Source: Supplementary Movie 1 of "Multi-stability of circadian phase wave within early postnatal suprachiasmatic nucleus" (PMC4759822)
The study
The authors culture coronal brain slices containing the suprachiasmatic nucleus (SCN, the master circadian clock) from 2-3 day old PER2::LUC knock-in mice, image the bioluminescence that reports the level of the clock protein Per2 for many days, and test how circadian phase is arranged in space and how brief warming affects it.

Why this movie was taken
It follows one cultured SCN before and after warming. The culture is kept at 36.0 °C; a temperature perturbation is a 6 h step to 38.5 °C. One is given on day 2 (about 10 to 16 h) and another during day 6; they may be labelled TS1 and TS2. Single panel. Colour appears to be circadian phase (position in the roughly daily Per2 cycle) computed at each grid point, not brightness; no colour key is visible in the two frames checked. Each block is one grid point (3 × 3 binned camera pixels), not a cell. Raw images were taken every 10 min; distinct movie frames are about 30 min apart. The printed clock runs from 0 d 0 h to 9 d 22 h. No scale bar is visible in those frames.

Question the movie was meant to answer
How is circadian phase distributed across the SCN over time, and does this spatial pattern change after a temperature perturbation?

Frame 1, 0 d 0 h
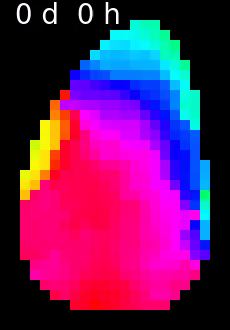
The suprachiasmatic nucleus is a network of thousands of clock neurons, each running a transcription-translation loop: CLOCK and BMAL1 switch on Per and Cry genes, and PER and CRY proteins accumulate, repress that activation and are degraded about once a day. PER2::LUC ties luciferase to Per2, so its light follows this cycle. From other work, VIP, other neuropeptides and GABA couple the cells, holding them to a common period while leaving stable phase differences between regions. That coupling makes the intact nucleus relatively resistant to temperature resetting, although warm pulses can shift clocks; the 6 h steps to 38.5 °C will test whether the regional phase order holds.

At the start, at 36.0 °C, the nucleus is ordered but not uniform. Most of the broad body, probably ventral and central, shares nearly one phase, suggesting strong local synchrony. Phase then changes smoothly through curved bands toward the narrow, probably dorsal tip and down one flank, while a thin strip on the opposite flank departs in the other direction. If the phase scale is linear, these extremes differ by more than half a cycle. One frame cannot show which region leads. Isolated mismatches at the margin may reflect weak rhythms there rather than real groups of cells.

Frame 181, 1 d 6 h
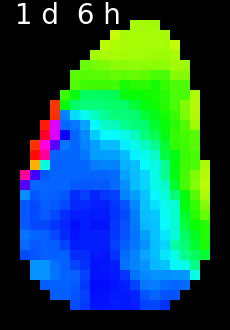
Before any warming, the SCN's coupled clocks run through more than one full Per2 cycle while keeping their phase order, and it is now clear which region leads. The narrow, probably dorsal tip and the adjoining flank reach each phase first; the broad body reaches the same phase about 10 h later, repeatedly through this interval. The curved bands between them make a wave of phase that sweeps into the body each cycle. This need not be a signal travelling across the tissue: cells with a common period and stable offsets would produce it. Dorsal-leading PER2 waves are known from other SCN slices.

The body and tip both complete a cycle in roughly 22–24 h, assuming a linear phase scale, so coupling probably holds them to a shared period. The opposite marginal strip instead trails the body by a variable 4–9 h and breaks into mismatched patches. Its cells may be weakly coupled or slower, though low-amplitude rhythms could also make phase unreliable there. This stable tip-to-body lag is the baseline for judging warming.

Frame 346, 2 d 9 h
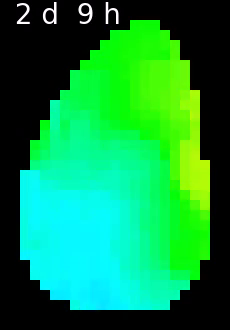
In the half-day before the marked warming, the phase map of the nucleus draws together while the body keeps lagging. Through about 1 d 19 h the tip leads the body by about 10 h, on a linear phase scale. The tip then appears to advance at only about half its earlier rate while the body keeps pace, so by 2 d 9 h the lead is about 4 h. The adjoining flank slows less and now leads most, by about 6 h.

The mismatched marginal strip also becomes mostly coherent, now about 2 h ahead of the body. Coupling, perhaps through VIP and GABA, could be delaying the tip's clocks and drawing in weak marginal rhythms. However, warming should start only at about 10 h, and much of this change is probably the response to heat spread backward by a phase calculation that uses a time window: in another slice from this study, already synchronous and running steadily, the computed clock speed also falls about 8 h before its heat label. Phase alone cannot show how much slowing was truly early.

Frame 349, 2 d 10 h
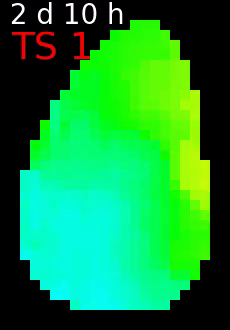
Warming begins here, marked by the TS 1 label, and the SCN shows no distinct response yet. All regions move only slightly through the Per2 cycle, about what ordinary clock progression would produce in this short time. The phase order persists: the flank is furthest ahead, then the tip, with the broad body last. The narrowed tip-to-body lag thus appears before the heat, but a phase estimate made over a time window has probably carried part of the later response backward, so the label does not mark a clean start.

This gradient sets the starting conditions for the perturbation. On a linear scale, the extremes of flank and body differ by roughly 7 h, so the same heat step meets cells at different clock stages. In other work, clock responses to temperature depend on circadian phase, and in fibroblasts HSF1 is needed for a heat pulse to synchronise Per2 rhythms (PMC3168500); here, regions could therefore shift unequally. Warming may also change luciferase activity directly, so early phase changes during the pulse will need caution.

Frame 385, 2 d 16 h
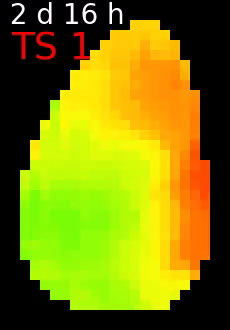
During the 6 h of warming, the SCN narrows its phase spread without losing its order: the flank still leads, then the tip, and the body still trails. On a linear scale, the body progresses by roughly 6 h, while the tip and mid-flank progress by only about 4 h. The tip's lead falls to about 2.5–3 h and the flank's from about 7 to 5 h, so the body catches up mainly because the leading regions run slow. The body itself moves fastest in the first 3 h, then slows, while the lower flank draws closer to the mid-flank.

Unequal progress under the same heat step fits phase- or region-dependent sensitivity, perhaps involving HSF1. However, the tip was already slow before warming, so coupling or time-windowed phase estimation could also explain the trend. Direct warming of luciferase may distort the rhythm's waveform too. Whether this tighter alignment outlasts the heat will be more informative.

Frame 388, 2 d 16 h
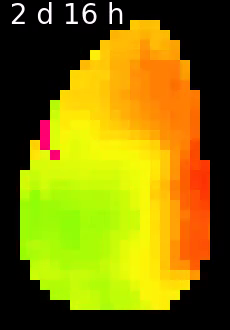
Warming ends here, as the TS 1 label disappears, and the SCN shows no immediate rebound. Nearly the whole nucleus takes one small step forward, roughly what half an hour of ordinary clock progression would give. The flank still leads, the tip follows and the body trails, so the narrowed phase gradient survives the first moments of cooling. That is expected: PER2 reflects slow synthesis and degradation, so a lasting shift will take hours to a full cycle to show.

The exception is a small cluster on the weakly organised margin, which jumps ahead by about 6 h on a linear scale while its neighbours barely move. These points land on almost one identical phase, and a molecular clock is unlikely to skip that far so quickly. More probably, a heat- or cooling-related feature in a weak rhythm was read as a cycle landmark. Whether the jump spreads into the better-coupled interior will test that reading.

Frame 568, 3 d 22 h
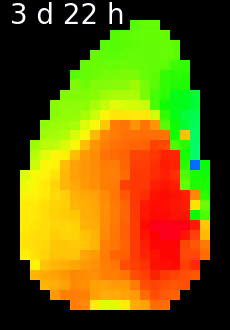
After warming, the whole SCN slows and the tip nearly stalls, which reverses the tip-to-body phase order. On a linear scale, the body covers about 12 h of cycle in the first 15 h, a delay of roughly 3 h, while the tip covers only about 7 h; around 2 d 20–23 h the tip and upper flank creep forward at about a fifth of normal speed. The tip draws level with the central body near 2 d 22 h, and by 3 d 22 h it trails by 4–4.5 h, still running a little slow. The upper flank falls further back. The mid-flank stays early until about 3 d 12 h, then drops behind through a patchy interval, leaving the body beside it furthest ahead across a sharp boundary.

The earlier narrowing therefore looks like the first half of this inversion rather than lasting synchronisation. Region-dependent delays, perhaps because cells met the heat at different phases, could leave this new order; the timing suits a heat response, but phase alone does not prove it.

The odd marginal cluster rejoins its neighbours without spreading inward, supporting a misread weak rhythm. Whether coupling restores the old order is the next test.

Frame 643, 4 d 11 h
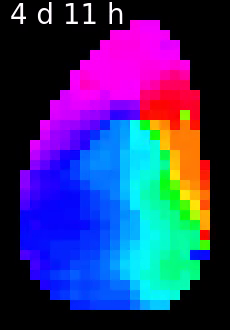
The SCN does not restore its old order; its phase map winds into a rotating pattern. On a linear scale, over about 13 h the body beside the late flank advances by about 14 h, the far side of the body and the tip by 10–11 h, and the upper and mid-flank by only 7–9 h. The tip's lag behind the central body grows from about 4.5 to 6 h.

The mid-flank now trails its neighbouring body by about 15 h, equivalent to leading by 9 h. As the gap passes half a cycle, from about 4 d 4 h, the patchy boundary opens a stretch where intermediate phases run the other way, with a phase singularity of opposite handedness at each end. The lower one is lost at the tissue margin by about 4 d 8 h. The upper one stays where body, tip and flank meet and together span every phase, as at the centre of a spiral wave.

Coupling probably gives conflicting signals across such a large mismatch and cannot pull both sides together. Blocks mixing light from opposed cells would also give weak, erratic phases, so the boundary patches need not be independent clocks. Whether the winding persists is the next test.

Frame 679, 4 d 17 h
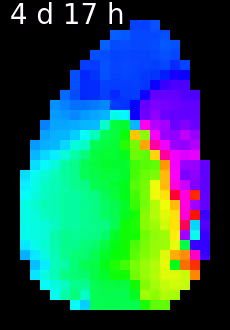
The SCN keeps its winding phase pattern for another quarter-cycle, and the order of arrival now behaves like a rotating wave. The phase held by the far body at the start reaches the tip about 5 h later. The tip's own starting phase passes to the upper flank within about 4 h, then to the flank-body boundary. The pivot stays near the upper end of that boundary, where body, tip and flank meet.

On a linear scale, the tip and most of the body advance by about 5–6 h in 6 h, so the tip's lag behind the central body holds near 6 h. The flank, slow until now, advances by roughly 7 h and closes on the tip. Coupling to the tip may be pulling it forward. The boundary carries an orderly run of intermediate phases, consistent with locally coupled cells, although blocks mixing opposed rhythms could produce similar values. The lower flank turns patchy, probably from weak or mixed rhythms. Sequential, unequally timed clocks could produce this rotation without a travelling signal; a full turn would strengthen the case.

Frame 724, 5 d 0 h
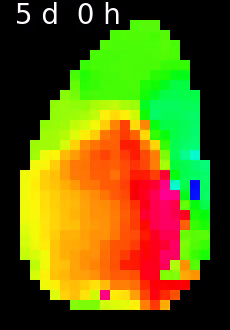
The SCN loses its winding pattern before a full turn is complete, as the mismatch across its boundary drops just below half a cycle. On a linear scale, over about 7 h the tip and upper flank advance by roughly 8 h, the lower flank by about 9 h and the central body by about 7.5 h, while the leading body beside the flank advances only 4–6 h. The tip's lag behind the central body falls from about 6 to 5 h, and the flank's lag behind its neighbouring body from about 15 to 11 h.

From about 4 d 20 h the pivot slides down the boundary as the upper stretch switches its intermediate phases to the opposite, now shorter, route. By about 4 d 22 h it meets scattered opposite-handed points lower down and disappears.

Late clocks speeding up while early ones slow fits coupling, perhaps through VIP. Yet the regions remain near antiphase, so a small change decides which way the boundary winds. If regional waveforms differ, apparent offsets would also swing with the stage of the cycle, without lasting realignment. Mixed light from opposed cells could flip the boundary phase too. The next cycle will show whether winding returns.

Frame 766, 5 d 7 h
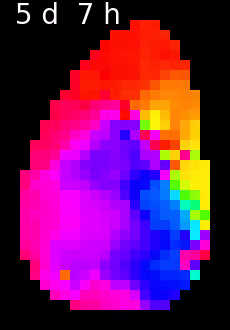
The SCN's boundary mismatch widens again and the winding pattern returns. On a linear scale, the tip and central body both advance by about 7 h in 7 h, holding the tip's lag between 5 and 6 h. The leading body beside the flank advances by about 8 h, mostly after 5 d 3 h, while the mid-flank covers only about 6 h. Their separation grows from about 11 to 14 h, past antiphase, and the lead over the body's far margin grows from about 5.5 to 7 h.

From about 5 d 3 h, the mid-boundary runs through intermediate phases by the opposite route to the upper boundary, so a pivot re-forms, lower down than before, with an opposite-handed partner on the lower flank. The partner is lost at the margin by about 5 d 7 h, leaving a single centre again. Near antiphase, coupling gives little consistent direction, so small differences can tip cells either way. The lower flank slips toward the body in scattered patches, where rhythms are probably weak. Mixed light from opposed cells could produce similar boundary phases, and no second warming is marked yet.

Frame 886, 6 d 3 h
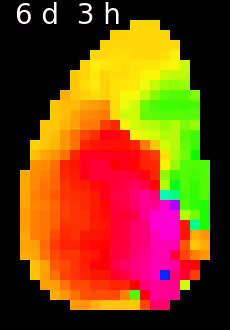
The SCN now carries its rotating pattern for nearly a whole Per2 cycle, then loses it just before the second warming. The pivot that formed around 5 d 3 h stays on the mid-boundary until about 6 d 2 h. At 5 d 16 h, on a linear scale, each phase is reached by the leading body, about 7 h later by the central body, 5 h later by the tip, 4 h later by the mid-flank, and 8 h later by the leading body again: a full turn.

The flank's lag behind the leading body rises to about 16 h and returns to 11–12 h by 6 d 2 h, nearly its value one cycle earlier. That swing recurs with cycle stage, so it is probably waveform rather than realignment. The tip's lag does shrink, from about 5.5 to 4 h.

The boundary stretch taking the opposite route shortens from both ends until its two opposite-handed pivots meet and vanish near 6 d 3 h; in heated SCN slices, such singularities wander and usually end by pair collision or at the edge (PMC9203024). The mismatch then falls quickly to about 7–10 h. Local coupling may have closed it, but a windowed phase estimate could also be anticipating the heat.

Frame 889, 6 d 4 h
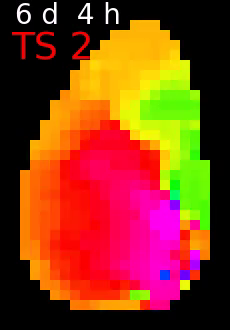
The second warming begins here, marked by the TS 2 label, and the SCN's main regions show no distinct response yet. Tip, central body and most of the flank take only a small step forward, about half an hour of cycle on a linear scale, as ordinary clock progression would give.

The heat now meets the network in roughly the reverse order from the first time: the body beside the flank leads, the tip follows and the flank trails that leading body by about 10 h. This helps separate two explanations for unequal responses: if tip and flank slow again, regional sensitivity is favoured; if the slowing moves to other regions, phase at the time of heating probably matters more.

A few points on the patchy lower flank jump by several hours, some toward the leading body's phase. This is too fast for PER2 turnover, so weak or mixed rhythms were probably reassigned rather than individual clocks reset by heat.

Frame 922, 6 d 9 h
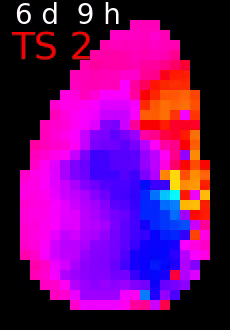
Through most of the second warming, the SCN keeps its phase order and does not repeat the regional slowing of the first. On a linear scale, over about 5.5 h the tip advances by nearly 6 h and the upper flank by about 5 h, near ordinary clock speed. The upper central body runs fastest, covering 6–7 h, so its lead over the tip grows by about half an hour. The flank still trails the leading body by about 10 h.

A fixed heat sensitivity that always slows tip and flank is therefore less likely. Starting phase may matter more, since this pulse meets tip and flank at different clock stages from the first; larger shifts could also appear after cooling, as before.

The mid-flank breaks into scattered mismatches, and a short boundary stretch briefly takes the opposite phase route again. Its near-antiphase neighbours probably give conflicting coupling, but low-amplitude or mixed rhythms, or heat altering luciferase output, could make phase unreliable there.

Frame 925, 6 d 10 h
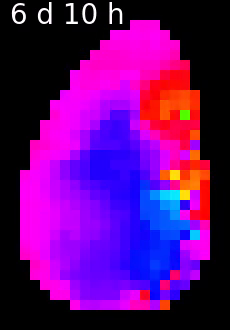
The second warming ends here, as the TS 2 label disappears, and the SCN shows no immediate rebound, as after the first. Tip and most of the body and flank take a small forward step, about half an hour on a linear scale, so the phase order survives: the body beside the flank leads, the tip follows and the flank trails. A later shift remains possible, because PER2 responds through slow synthesis and degradation.

A few points at the upper edge of the central body move ahead by roughly 2–3 h, extending the advanced zone slightly toward the tip. This continues the region's faster running during the heat, but so large a step in half an hour is more likely a weak or mixed edge rhythm joining its neighbours than clocks reset by cooling.

Along the mid and lower flank, isolated points jump by many hours while neighbours barely change, and the boundary stretch taking the opposite phase route becomes more broken. Single clocks are unlikely to reset this fast; weak or mixed rhythms were probably assigned new phases. The next cycle will show whether the tip or flank falls behind again.

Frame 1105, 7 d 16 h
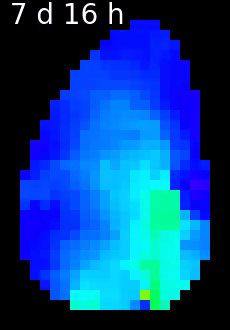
After the second warming, the SCN draws its clocks together instead of pulling them apart. On a linear scale, the upper flank runs through about 14 h of cycle in the first 10 h, the tip about 13 h and the mid-flank even more, while the body beside the flank covers about 10 h. By 6 d 20 h the flank's lag behind that body falls from about 9–10 h to about 6 h in the upper flank and 2 h in the mid-flank, and the sharp boundary dissolves through scattered mismatches. The mid-flank changes too fast for simple acceleration; weak rhythms there were probably reset or re-entrained.

This opposite outcome suggests that heat's effect depends on the network's starting phases: late clocks may have been advanced, after which coupling, perhaps through VIP, could recapture them. The mismatch had begun falling a few hours before the label, when a windowed phase estimate may already have included the heat.

Around 7 d 3–8 h the whole nucleus then slows to about four-fifths of normal speed, a later and milder delay than after the first pulse. A smooth gradient remains through 7 d 16 h, with the body leading and the flank about 5 h behind, not the original tip-first order.

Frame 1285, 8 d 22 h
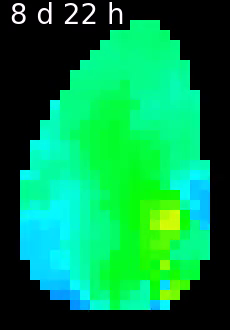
Through another full Per2 cycle without heat, the SCN keeps its new order and forms no lasting winding pattern, but its margins begin to drift. On a linear scale, the tip and upper flank advance by about 30 h in 30 h, the advanced core by about 29 h, and the central body, far margin and mid-flank by about 28 h, so the nucleus still shares a period of roughly 24–26 h. Phases are closest around 8 d 0 h, when the mid-flank trails the leading body by about 4 h; by 8 d 22 h that lag is about 7 h, and up to 9 h between the extremes. Part of this swing follows the stage of the cycle, but against the tip, the mid-flank and far margin also slip by about 1.5–2 h, so some drift is real.

The order is now centre-first: an advanced core extends up the body, with late zones on both sides. Core coupling, perhaps through VIP, is probably stronger, leaving sparsely connected marginal clocks to drift. Scattered mismatches at the lower edge appear too abruptly for PER2 turnover and probably reflect weak rhythms.

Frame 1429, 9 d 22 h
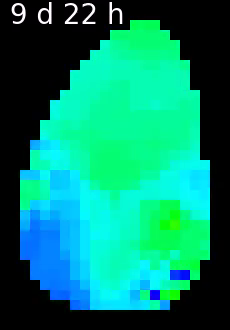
In the last cycle the SCN loses its centre-first order but stays broadly coherent. On a linear scale, over 24 h the tip, mid-flank and lower flank advance by about 24–25 h, but the core only by about 23 h and the leading body beside the flank by about 21 h. The tip draws level with the core and ends with it, while the central body lies about 1 h behind and the lower body 2–3 h. The leading body shrinks to an isolated early island, about 1 h ahead of the tip. The mid-flank's lag behind that island shrinks from about 7 to 3–4 h, so a strongly dominant core is less likely. The far margin still slips, now 2–4 h behind the tip.

Early regions slowing fits mutual coupling, though phase estimates may be less reliable near the recording's end. Lower-edge points jump erratically, probably from weak rhythms.

Across the movie, shared timing outlasts any fixed phase map: the original strong tip lead never returns. Order breaks up after one warming and gathers after the other, but without an unheated control of this slice, heat cannot be fully separated from drift.

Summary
Each SCN neuron times itself with a transcription-translation loop in which PER and CRY repress their own genes; coupling, probably through VIP and GABA, holds the cells near a common roughly 24 h period. At first the probably dorsal tip and adjoining flank led the broad body by about 10 h (linear scale assumed), a stable wave of phase. Around the first warming (2 d 10–16 h) the gradient narrowed. Afterwards the whole nucleus slowed and the tip nearly stalled; tip and body drew level near 2 d 22 h, and by 3 d 22 h the tip trailed. From about 4 d 8 h the phase map rotated around a pivot on the flank-body boundary. The winding lapsed near 4 d 22 h, returned at about 5 d 3 h and ran for nearly another full cycle. It ended around 6 d 3 h. After the second warming (6 d 4–10 h), late regions caught up within about half a day. A centre-first order followed, then a broadly coherent nucleus by 9 d 22 h, with one margin late.

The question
The movie answers the first half clearly: phase is organised regionally, in smooth gradients with occasional sharp boundaries (0 d 0 h, 3 d 22 h, 9 d 22 h). The second half is answered for this slice: the pattern changes around each warming, from a tip-led wave to an inverted and then rotating pattern (2 d 16 h to 6 d 2 h), then to near-synchrony (6 d 10 h to 7 d 0 h). Heat is the likely trigger but is not proven. Changes appear before both labels, yet another heated slice of the study, running in steady synchrony, also seems to slow about 8 h before its label, so phase estimates probably spread responses backward. This slice has no unheated control.

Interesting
Opposite outcomes followed the two warmings: regions pulled apart, then together. Heat may act according to each region's starting phase. In related heated-slice data, one pulse created phase singularities and a later one did not, and timing was judged critical (PMC9203024). Confidence is moderate, with two pulses here. Heating many slices at different phases, beside unheated controls, would test this.

Pivots arose at the boundary as its mismatch passed half a cycle, and vanished as it fell back. I am confident of the rotating phase map, less that every boundary phase belongs to cells, since mixed light can mimic intermediate phases and a similar point also appeared at the weak margin before heating. Offsets also swung with cycle stage, so the lapse at 4 d 22 h may be partly waveform. Single-cell imaging with amplitude maps, with and without VIP-receptor block, would help.

The tip lost its strong lead and did not regain it, although near-daily cycling continued. Phase order may be one of several states the network allows, rather than fixed by anatomy. Confidence is moderate for the loss, lower for the cause; slow drift in culture is an alternative. Long unheated recordings and local connection cuts would test it.

